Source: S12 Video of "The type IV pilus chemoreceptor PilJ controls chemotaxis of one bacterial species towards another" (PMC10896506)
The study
The authors delete or mutate genes of the Pil-Chp system, a putative chemosensory system for type IV pilus (twitching) motility in the bacterium Pseudomonas aeruginosa, and film and track single cells on a surface, alone or with Staphylococcus aureus, which secretes peptides.

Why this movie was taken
It is a control for flagella. The P. aeruginosa cells lack pilK (predicted to encode the enzyme that methylates the putative chemoreceptor PilJ) and flgK (flagellar hook), so they cannot use flagella-mediated motility. The caption says they are in coculture with wild type S. aureus (cocci); the main text says monoculture for this strain. Cells lie between a glass coverslip and an agarose pad. Phase contrast, 100x oil objective, single panel, no fluorescent marker. Acquired every 2 s; caption says every 20th frame is shown (about 40 s apart), though the clock and frame count suggest about 46 s. Printed clock (h:mm:ss, taken as time after inoculation) runs from 2:59:59 to 5:31:00. Scale bar 10 µm.

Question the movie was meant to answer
Without PilK and without flagella, do P. aeruginosa cells move, and if so when, how (singly or in groups) and in which directions relative to S. aureus?

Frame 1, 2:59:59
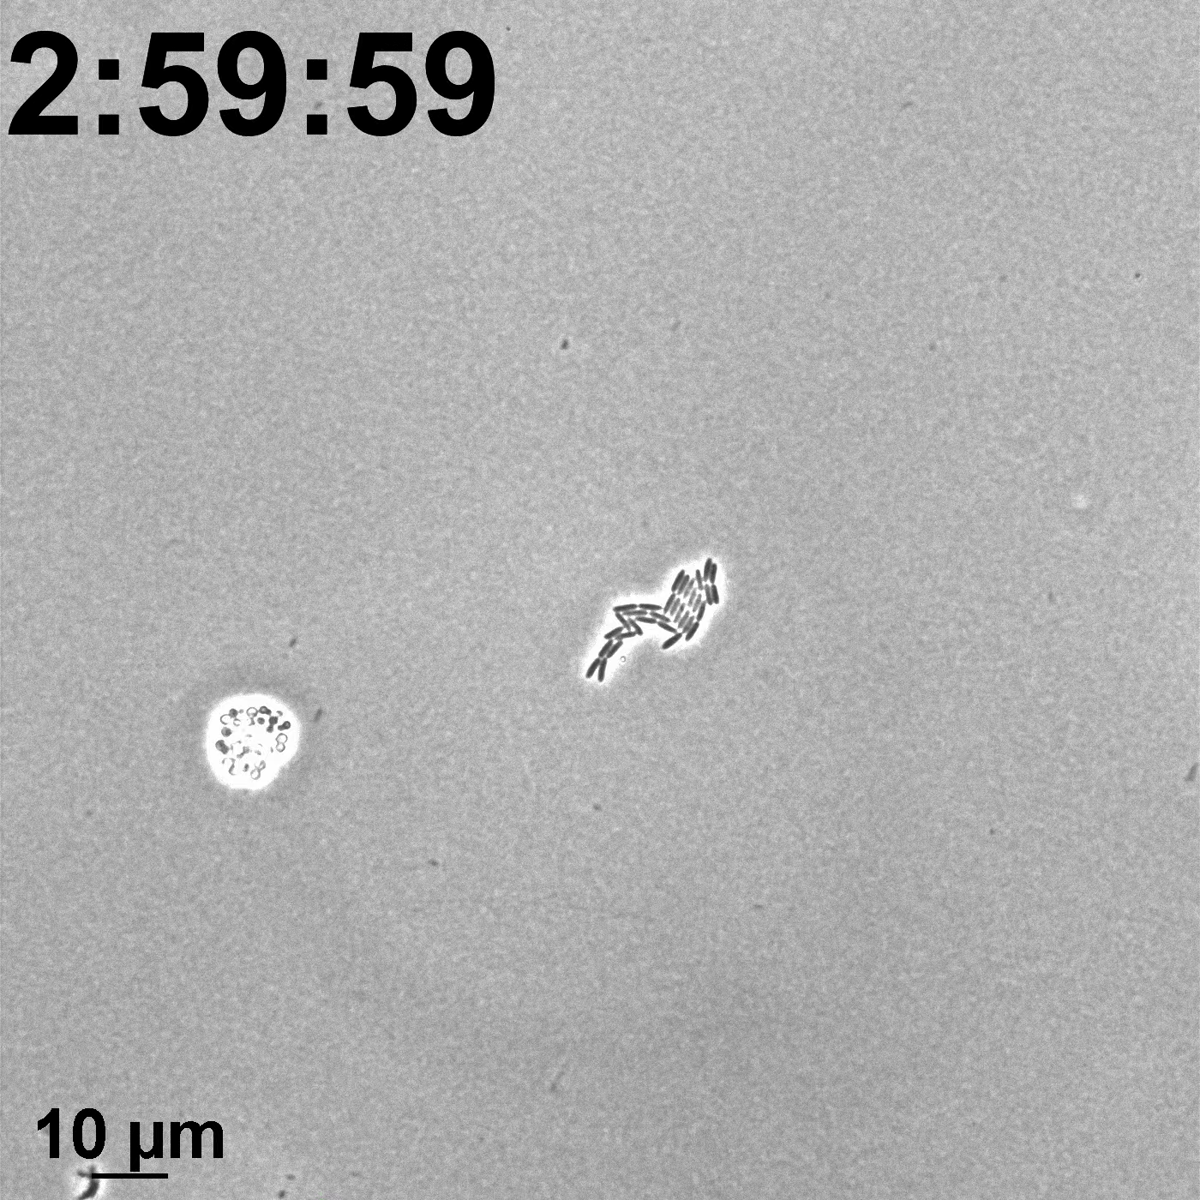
Two species share the thin space between coverslip and agarose. The round cells packed into a cluster about 12 µm wide are *S. aureus*, so this field is a coculture, as the caption says. Roughly 40 µm away lies a single microcolony of about thirty *P. aeruginosa* rods.

On a surface, *P. aeruginosa* normally twitches: type IV pili extend from a pole, attach and retract, pulling the cell along. From other work, PilJ signals through the kinase ChpA to PilG and PilH, which tune pilus activity and cAMP. PilK is predicted to add methyl groups to PilJ and so adjust its sensitivity, as in the adaptation step of chemotaxis (PMC12632253). Without PilK, receptor sensitivity may be mis-set, while loss of FlgK rules out swimming as the explanation for any movement. The test is whether these cells still leave, alone or together, and whether they head toward the peptide-secreting cocci.

At three hours the rods are still together, lying side by side and end to end in a compact raft with a kinked arm. Growth and division with little dispersal would produce this, the kinks probably arising as elongating cells push on one another. No single rods have ventured into the gap. One frame cannot show whether pili are working.

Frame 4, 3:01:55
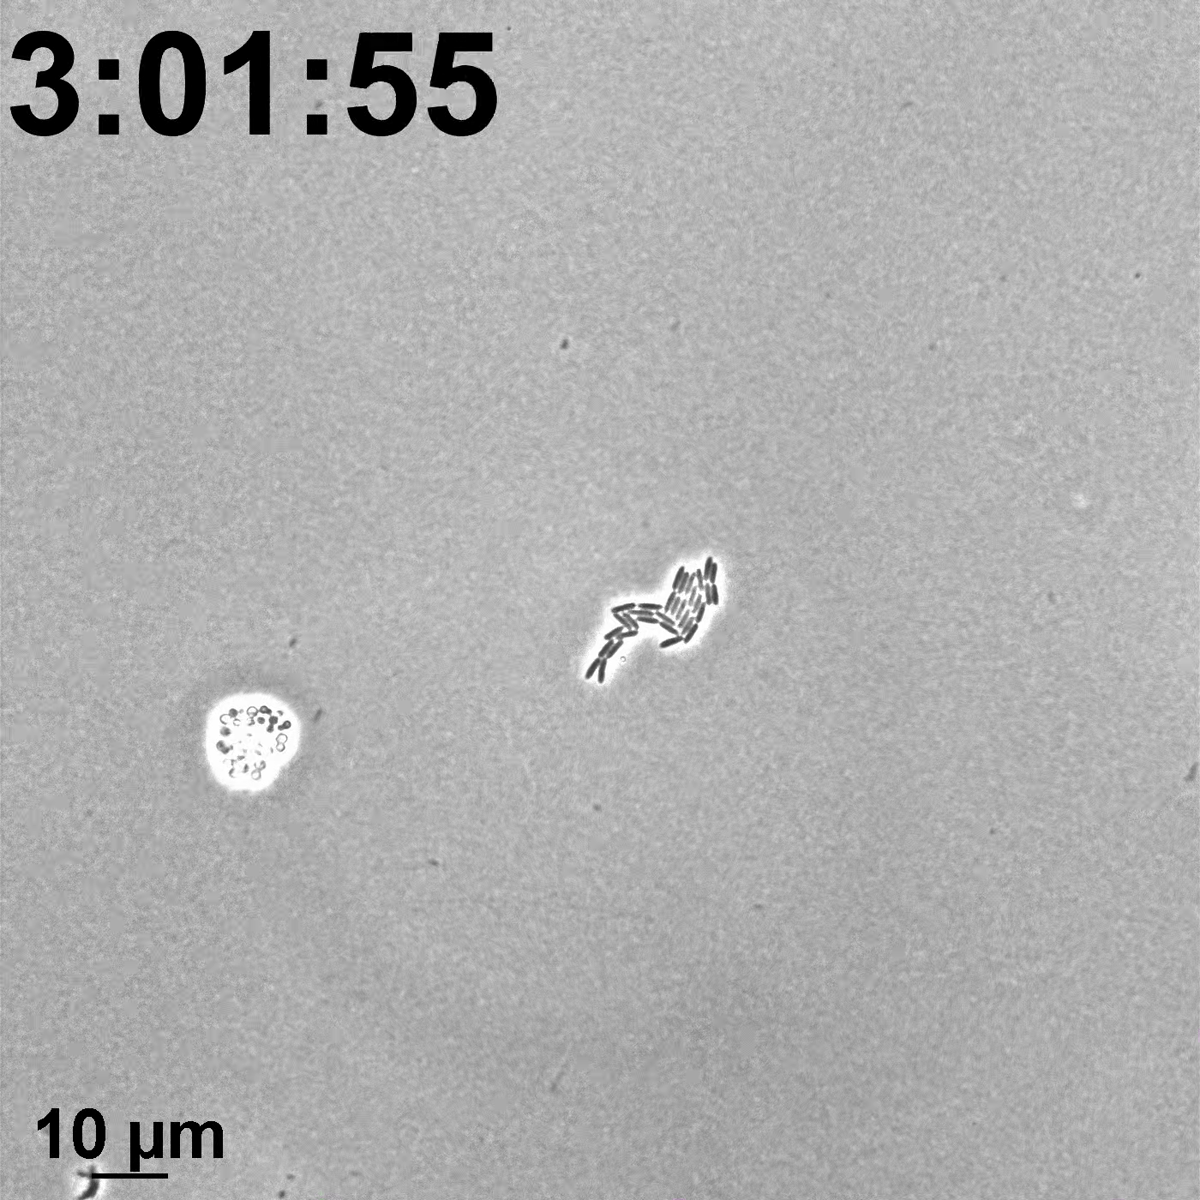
The *P. aeruginosa* rods are not twitching out of their microcolony over these two minutes, but they are not still either. The outermost rod at the elbow pokes out about 0.8 µm by 3:01:17 and is back by 3:01:55, while the rod at the hinge swings and slides a little. The raft otherwise keeps its kinked arm and side-by-side packing, no rod separates, and the gap to *S. aureus* stays empty. In other work, actively twitching cells cover roughly a micrometre or more per minute, so a sustained run by even one rod should have shown.

A push out followed by a return is not what steady growth would give. Brief pilus pulls on the surface or on neighbours could do it, and so could rods slipping under growth stress. The frames cannot separate these, nor tell whether cells make few pili or are held in place by their neighbours. Growth itself is too slow to see here: each rod would lengthen by only about 3%. The *S. aureus* cluster is essentially unchanged, and there is no directional response to it yet.

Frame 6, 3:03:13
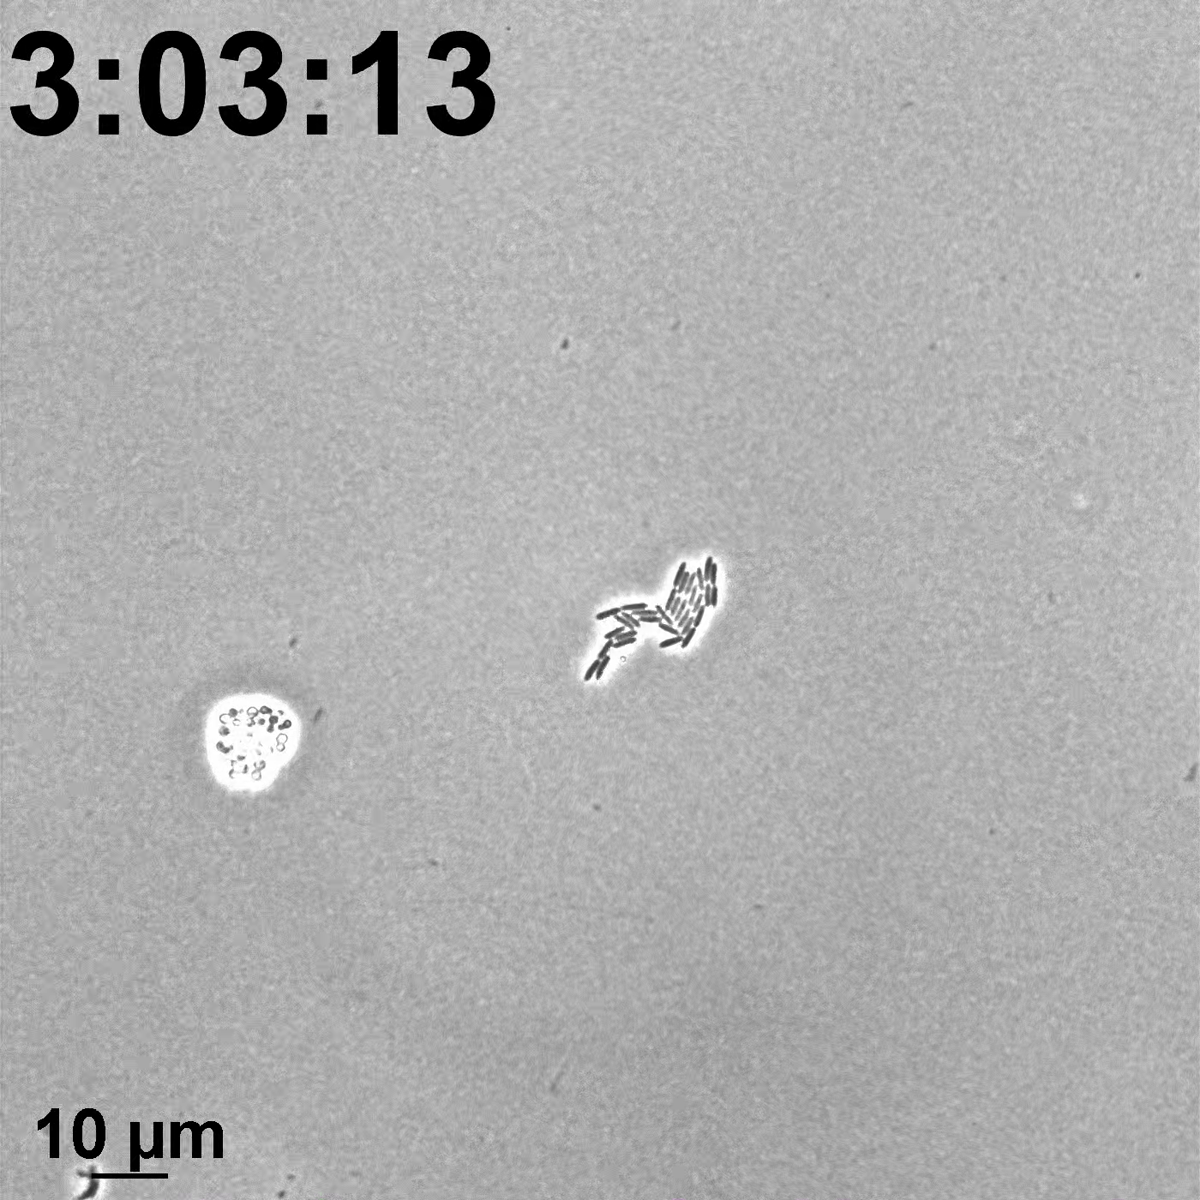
The *P. aeruginosa* rods in the kinked arm are now moving against one another, although none has left the group. The two rods at the arm's tip, splayed into a V before, have swung nearly parallel by 3:02:34. By 3:03:13 a rod at the elbow juts roughly 2 µm outward, and the rods behind it have bunched. The densely packed block at the other end barely changes.

Growth should add only a few percent to each rod in 78 s, so steady elongation cannot account for this. The likeliest motor is pilus retraction, with cells tugging on the surface or on neighbours; FlgK loss makes flagella an unlikely source. Sudden release of stress stored by growth in the kinks is another possibility, and cells at the loosely packed end would yield first either way.

The protruding rod happens to lie on the *S. aureus* side, but one short shift is no evidence of directed movement.

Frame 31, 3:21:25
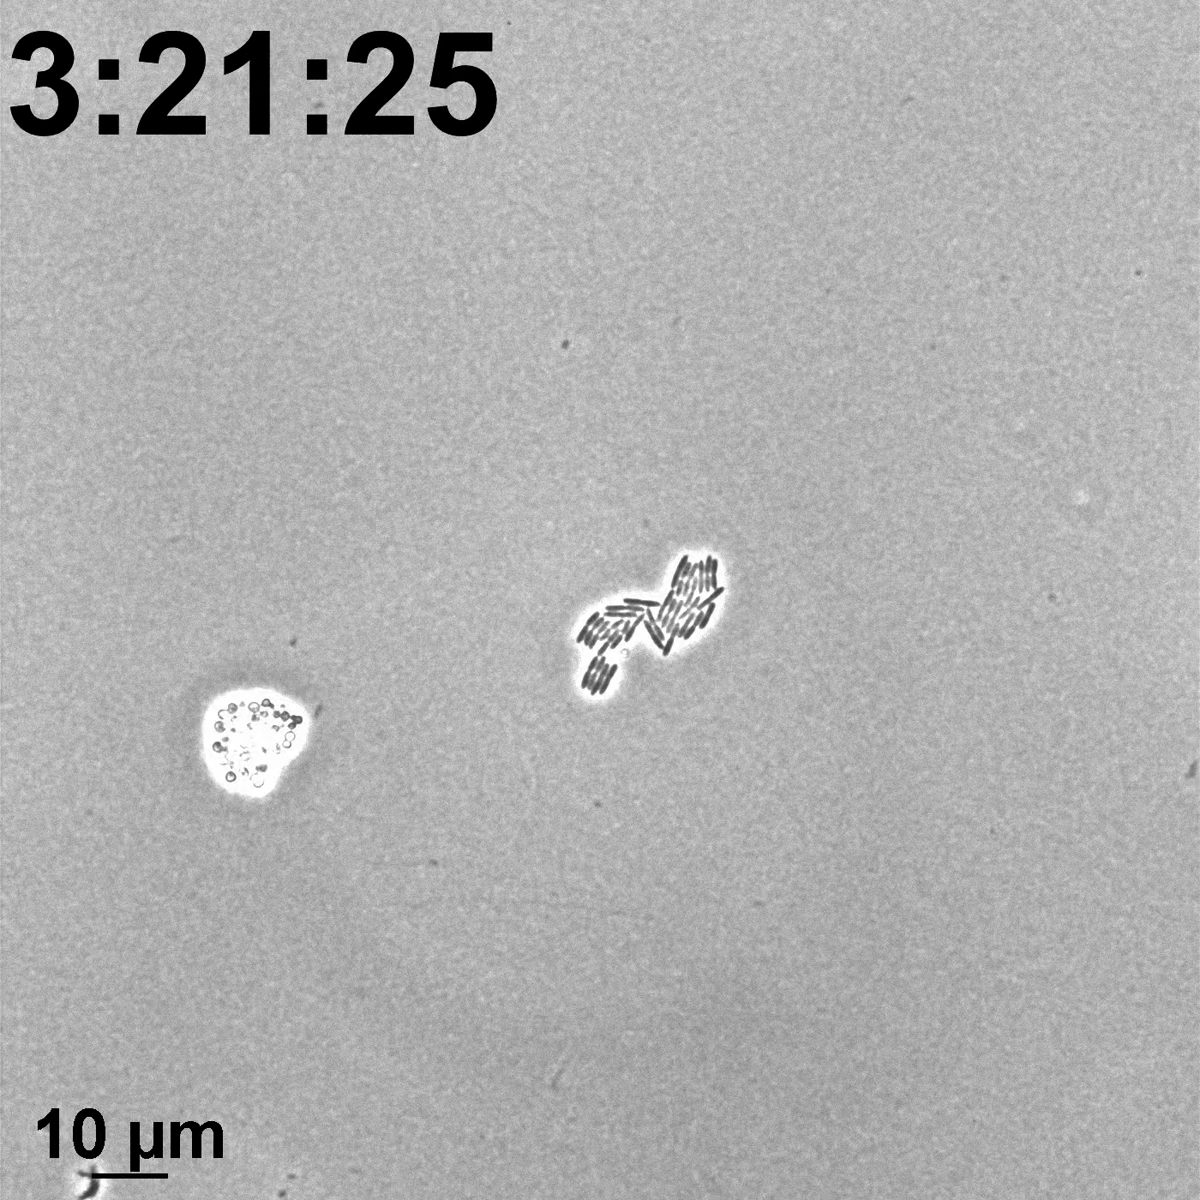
*P. aeruginosa* grows and divides over these 18 minutes, but cells also change places within the colony. A pair of rods beside the hinge, projecting from the older raft by 3:13:13, has crossed the open notch by 3:13:54, moving about 3.4 µm in 41 s to dock on the arm's flank. By 3:14:35 the pair lies parallel to the two tip rods, and this row of four then grows into the small tip block. So the tip block was founded by recruitment as well as by division. Growth cannot carry a separated pair that far so fast, which makes this the best sign yet of working pili, either the pair's own or those of the arm's cells pulling it in.

Meanwhile, the elbow fills with parallel rods, turning a thin kinked arm into a second packed raft hinged to the first by a chevron of tilted cells. Rod area rises by about 40%, a doubling time near 40 minutes, so growth accounts for most of this filling. The side-by-side packing probably reflects adhesion and confinement under the agarose.

The jutting rod noted at 3:03 did not start an exit: neighbours now flank it. The colony spreads only about 1–2 µm, at both ends, so there is no bias toward *S. aureus*, whose own cluster enlarges modestly, consistent with growth.

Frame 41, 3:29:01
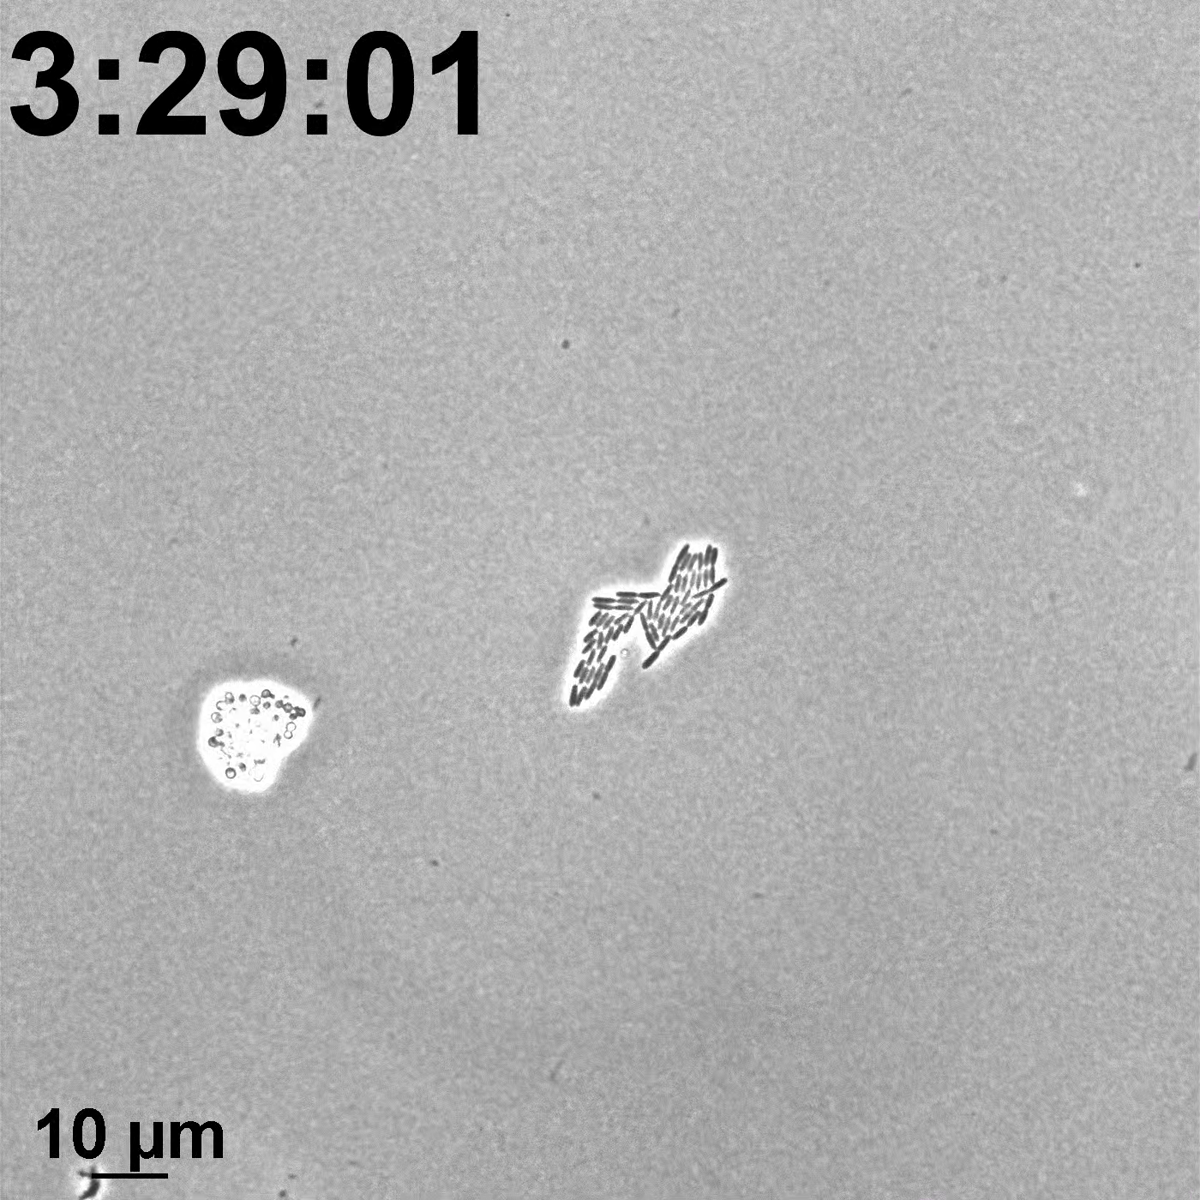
The *P. aeruginosa* arm is straightening as its rods align, and still no cell has left. The tip block and elbow raft, separated by a notch at 3:21, join into one continuous raft. The elbow rods begin tilting in line with the tip within about two minutes, and by 3:25:33 the notch is nearly gone; later change there is slower. Growing rods confined to a thin layer tend to align and slide past one another, so buckled junctions can relax this way. Growth of roughly an eighth in these eight minutes, plus this unfolding, could account for the tip's roughly 2–3 µm advance. Coordinated pilus pulling could also help.

By 3:26:56 a rod near the hinge has slid partly out of the older raft and remains attached at 3:29. It could be squeezed out by neighbours or exploring with its pili; continued travel would favour pili. The arm's tip is slightly nearer *S. aureus*, but it advances along the raft's own axis, so this does not show directed motility.

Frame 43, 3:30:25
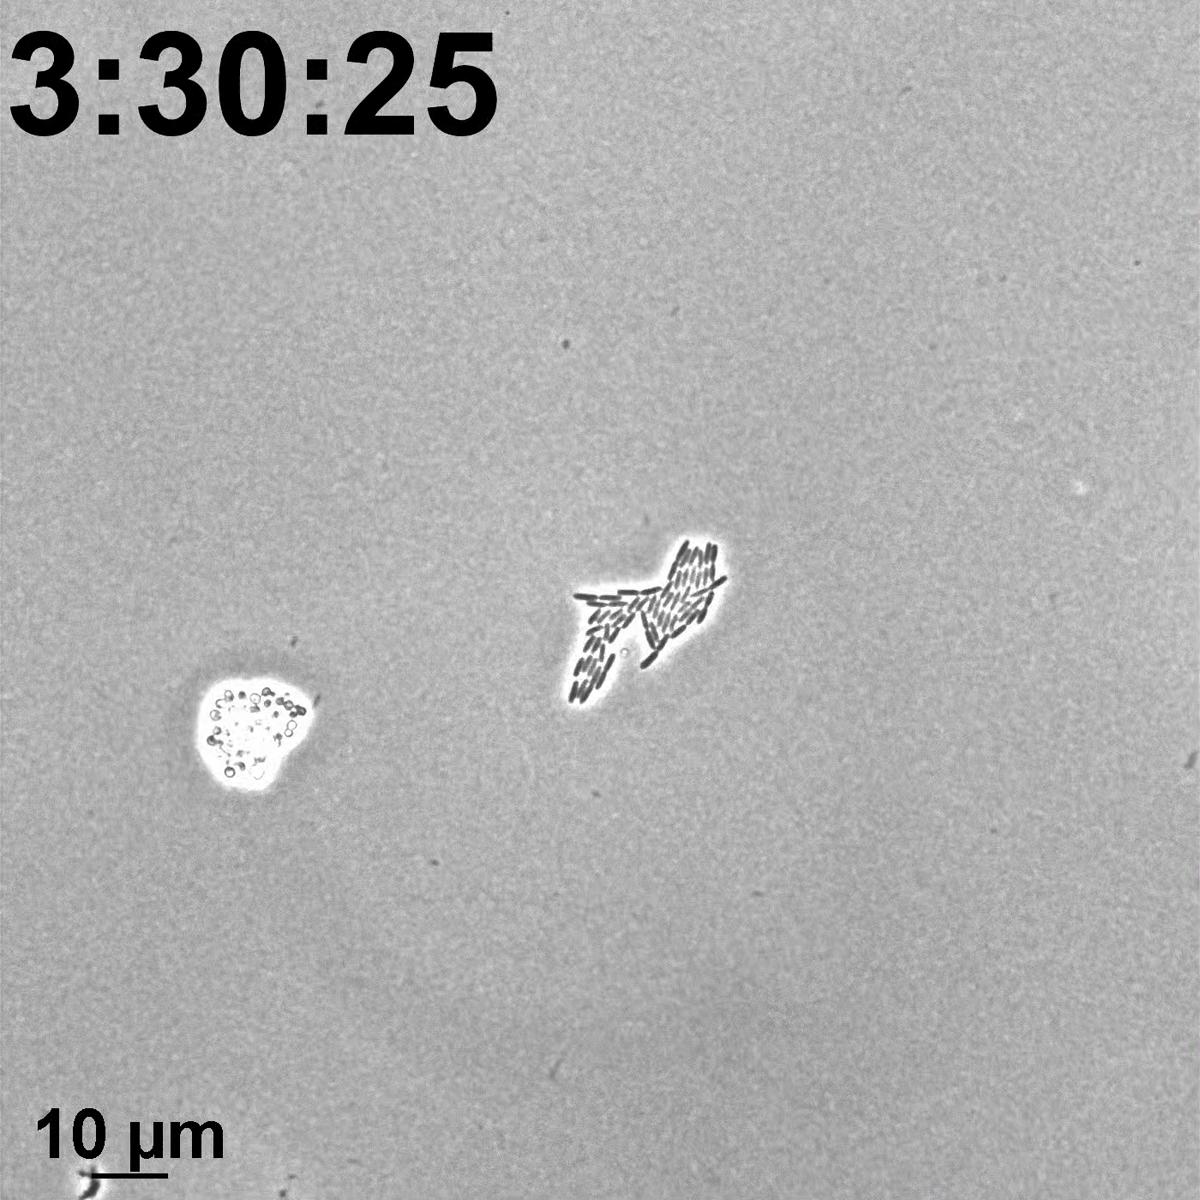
A short file of *P. aeruginosa* rods at the elbow is now pushing outward while the rest of the colony nearly holds its place. These rods lie crosswise to the arm, and their leading end advances about 1 µm by 3:29:43 and about 2.4 µm by 3:30:25, leaving the front rod jutting beyond its neighbours while still attached.

Growth alone is too slow: at the colony's doubling time of about 40 minutes, a file about 10 µm long would gain only about 0.25 µm in 84 s. Two similar steps in one direction fit repeated pilus retraction at twitching-like speed somewhat better than a single sudden release of stress, but squeezing by growing neighbours remains possible. The rod that had slid out of the older raft goes no further, weakening the case for exploration there.

The front rod moves along its own axis, broadly to the *S. aureus* side but not straight at the cluster, so its packing could set the heading. *S. aureus* is essentially unchanged.

